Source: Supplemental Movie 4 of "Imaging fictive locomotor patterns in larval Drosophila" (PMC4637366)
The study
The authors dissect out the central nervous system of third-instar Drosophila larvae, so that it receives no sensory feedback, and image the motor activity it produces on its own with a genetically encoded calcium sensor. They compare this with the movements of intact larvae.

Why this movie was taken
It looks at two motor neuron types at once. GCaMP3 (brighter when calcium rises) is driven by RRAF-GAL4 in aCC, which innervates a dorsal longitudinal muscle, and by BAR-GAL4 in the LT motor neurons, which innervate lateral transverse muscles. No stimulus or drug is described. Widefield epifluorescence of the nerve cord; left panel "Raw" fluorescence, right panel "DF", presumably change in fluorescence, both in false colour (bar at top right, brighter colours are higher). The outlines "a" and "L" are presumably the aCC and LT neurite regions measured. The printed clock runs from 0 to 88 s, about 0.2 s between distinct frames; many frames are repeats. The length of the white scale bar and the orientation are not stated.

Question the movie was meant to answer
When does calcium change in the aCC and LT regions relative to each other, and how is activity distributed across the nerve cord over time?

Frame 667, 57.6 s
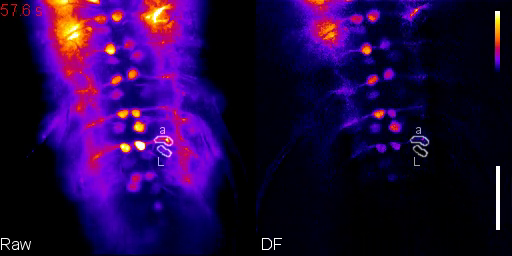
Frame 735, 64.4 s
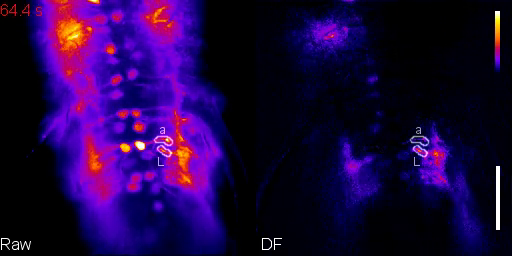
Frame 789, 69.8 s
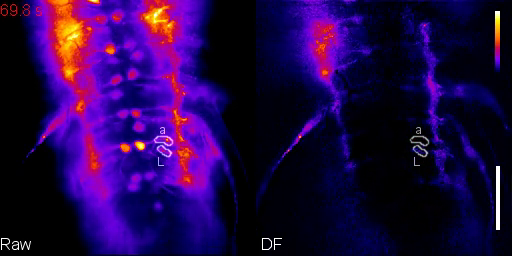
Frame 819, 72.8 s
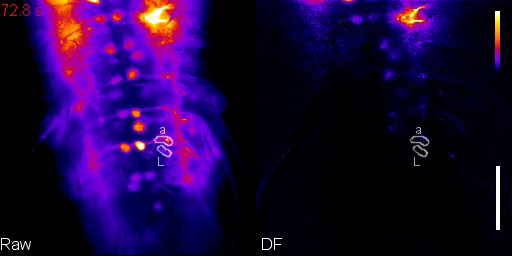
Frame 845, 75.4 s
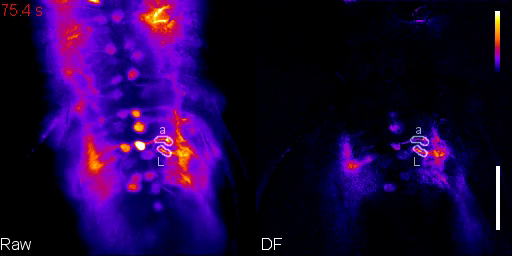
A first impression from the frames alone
Repeating three-part sequence with alternating side: one-sided far-end drive, backward wave, cord-wide lateral burst. Seen: far-end drive across the midline (about 57-62 s), a backward wave (62-67 s) and a cord-wide lateral burst (68-71 s) are followed by measured-side far-end drive (71-73 s), a second backward wave (73-79 s) and a second burst (80-83 s), then far-end drive across the midline again (84-88 s). The notes treat these as three separate phenomena. Together they make two full cycles and the start of a third, and the leading side flips each time. Inference: a compound motor programme, or a slow network state, may chain turn-like, backward and burst modules, with crossed inhibition or fatigue setting the alternation. The cord also produces no posterior-initiated bout after about 50 s, so this looks like a switch of state. Only two complete cycles exist, so chance is possible.

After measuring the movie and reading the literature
Turn-like drive, backward wave, burst: two rounds only
An isolated fly-larva nerve cord twice ran a one-sided front-end drive, a backward wave and a brief near-simultaneous side burst, with the leading side switching, but the paper's own longer trace shows no third round at the measured segment, and other recordings do not reliably switch sides.

What did not hold comes first. Chaining and side alternation cannot be tested statistically here, and what could be checked went against them. Fig. 5D of the paper is the same recording: six LT peaks fall on one line against my trace, residuals at most 0.22 s. It runs about 75 s past the movie. After the third one-sided drive it shows no backward wave or burst at the measured segment, but forward waves at about 104, 134 and 164 s. The supposed switch of state was a passing backward bout. A right-sided drive at the movie's start was followed by a forward wave, so 2 of 4 one-sided drives led to a backward wave. Fig. 5D covers one segment, so a wave that died earlier would be missed.

Across a backward wave the leading side switched 2 of 2 times here and once in Fig. 1F, but repeated in S2 (1), S1 (1) and Fig. 4B (3): 3 switches, 5 repeats. Within this cord all four drives do alternate, which chance gives one time in eight. Crossed inhibition and fatigue are untested.

The observation itself is correct. From 57 to 88 s, anterior drive becomes one-sided on image left (peak 61.8 s), a wave runs front to back (62.4-67 s), and a short burst appears along both sides (69-70 s). The right anterior end then leads (72.8 s), followed by a second wave (73.4-78.8 s) and a second burst (81-82 s); left drive then rises until the movie ends. Backward waves take 2.5-3.1 s per 100 px, forward waves 3.7-4.9 s the other way, and bursts under 0.5 s with a slight posterior lead. This rules out drift, bleaching or display scaling as the source.

That turn-like asymmetry goes with backward waves is known: the source says so, and a 2025 study of 15 preparations reports head-sweep/backward-wave transitions above 50% in backward-biased cords.

What remains is the burst. LT signal peaks again 4.8 and 5.2 s after 2 of 2 backward waves; the five-wave average in Fig. 5E has the same hump, though it may include these waves. The paper plots it at one segment without comment in the text I read; the movie adds near-synchrony along the cord. LT muscles co-contract between forward waves, so this may be a backward counterpart. That is inference from two events in one animal. No such burst was visible in S1 or S2, where a broader driver may hide it.

Verdict: observation confirmed, alternating programme unsupported, modest interest.

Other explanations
(A) Compound motor programme with crossed inhibition or fatigue setting alternation: about 0.07. For: 2 of 2 switches here, 4 drives alternating in all. Against: 5 same-side repeats against 3 switches over all material; the third round gave no wave at the measured segment.

(B) Weaker: wave and following burst are a fixed pair, drive side independent: about 0.4, compatible with the best explanation. For: 2 of 2 here; Fig. 5E (may include these same two waves, so not independent); a falling LT signal at -17 s and small peak at -13 s, which I infer may be an earlier pair. Against: no separate abdominal hump in S1 (5 backward waves, the last cut by the movie's end) or S2 (2 backward waves).

(C) Lasting switch of network state after about 50 s: under 0.05. Forward waves return at about 104 s; the authors' red bar marks a backward bout at about 59-86 s.

(D) Imaging artefact: under 0.03. Opposite wave directions, independent sides, presence in Raw. Widefield blur could soften small delays but not create 10-12 separate band peaks per side.

(E) The burst is a fast or aborted forward-going event: about 0.2. For: posterior lead in all 4 side-by-burst measurements. Against: 8-14 times flatter than forward waves in the same cord.

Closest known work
PMC12088524 (PLoS Biol 2025; passages opened): nearest. 15 isolated CNS, head sweeps scored by side, transition matrices. Same: backward waves arise after symmetric or asymmetric (head-sweep) thoracic activity; in backward-biased preparations head-sweep to backward-wave or reverse transitions exceed 50%. Differs: no aCC/LT separation and no post-wave LT burst in the passages read.

PMC10409504 (eLife 2023; passages opened): LT muscles co-contract in all segments between waves; A31c and A26f are synchronously active. Differs: described for forward crawling; a post-backward LT burst was not found in the passages read.

PMC6572865 (Nat Commun 2019; passages opened): direction-specific feedback neurons drive transverse muscles with a delay. Differs: sequential, not cord-wide synchronous.

PMC4637366 (source, opened): Figs 1F, 4B, 5D, 5E.

PMC8134441 and PMC9018013: search openings only.

What is left as new: the near-synchrony along the cord of the burst after 2 of 2 backward waves in one cord.

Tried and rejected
Raw RGB sums for S1/S2 asymmetry gave compressed traces; redone after colour-map inversion. The search for a separate abdominal burst in S1 and S2 used band traces that clearly resolve their waves and found none; an LT-only event could still be diluted by the all-motor-neuron driver. No statistical test of alternation: too few drives. A lasting state switch was rejected by Fig. 5D. LT before aCC in the bursts was dropped as a claim: only burst 2 has a separate aCC peak (81.4 against LT 81.0 s); in burst 1 aCC just rises on into the next drive. aCC-to-LT delay in the waves is the paper's own result.

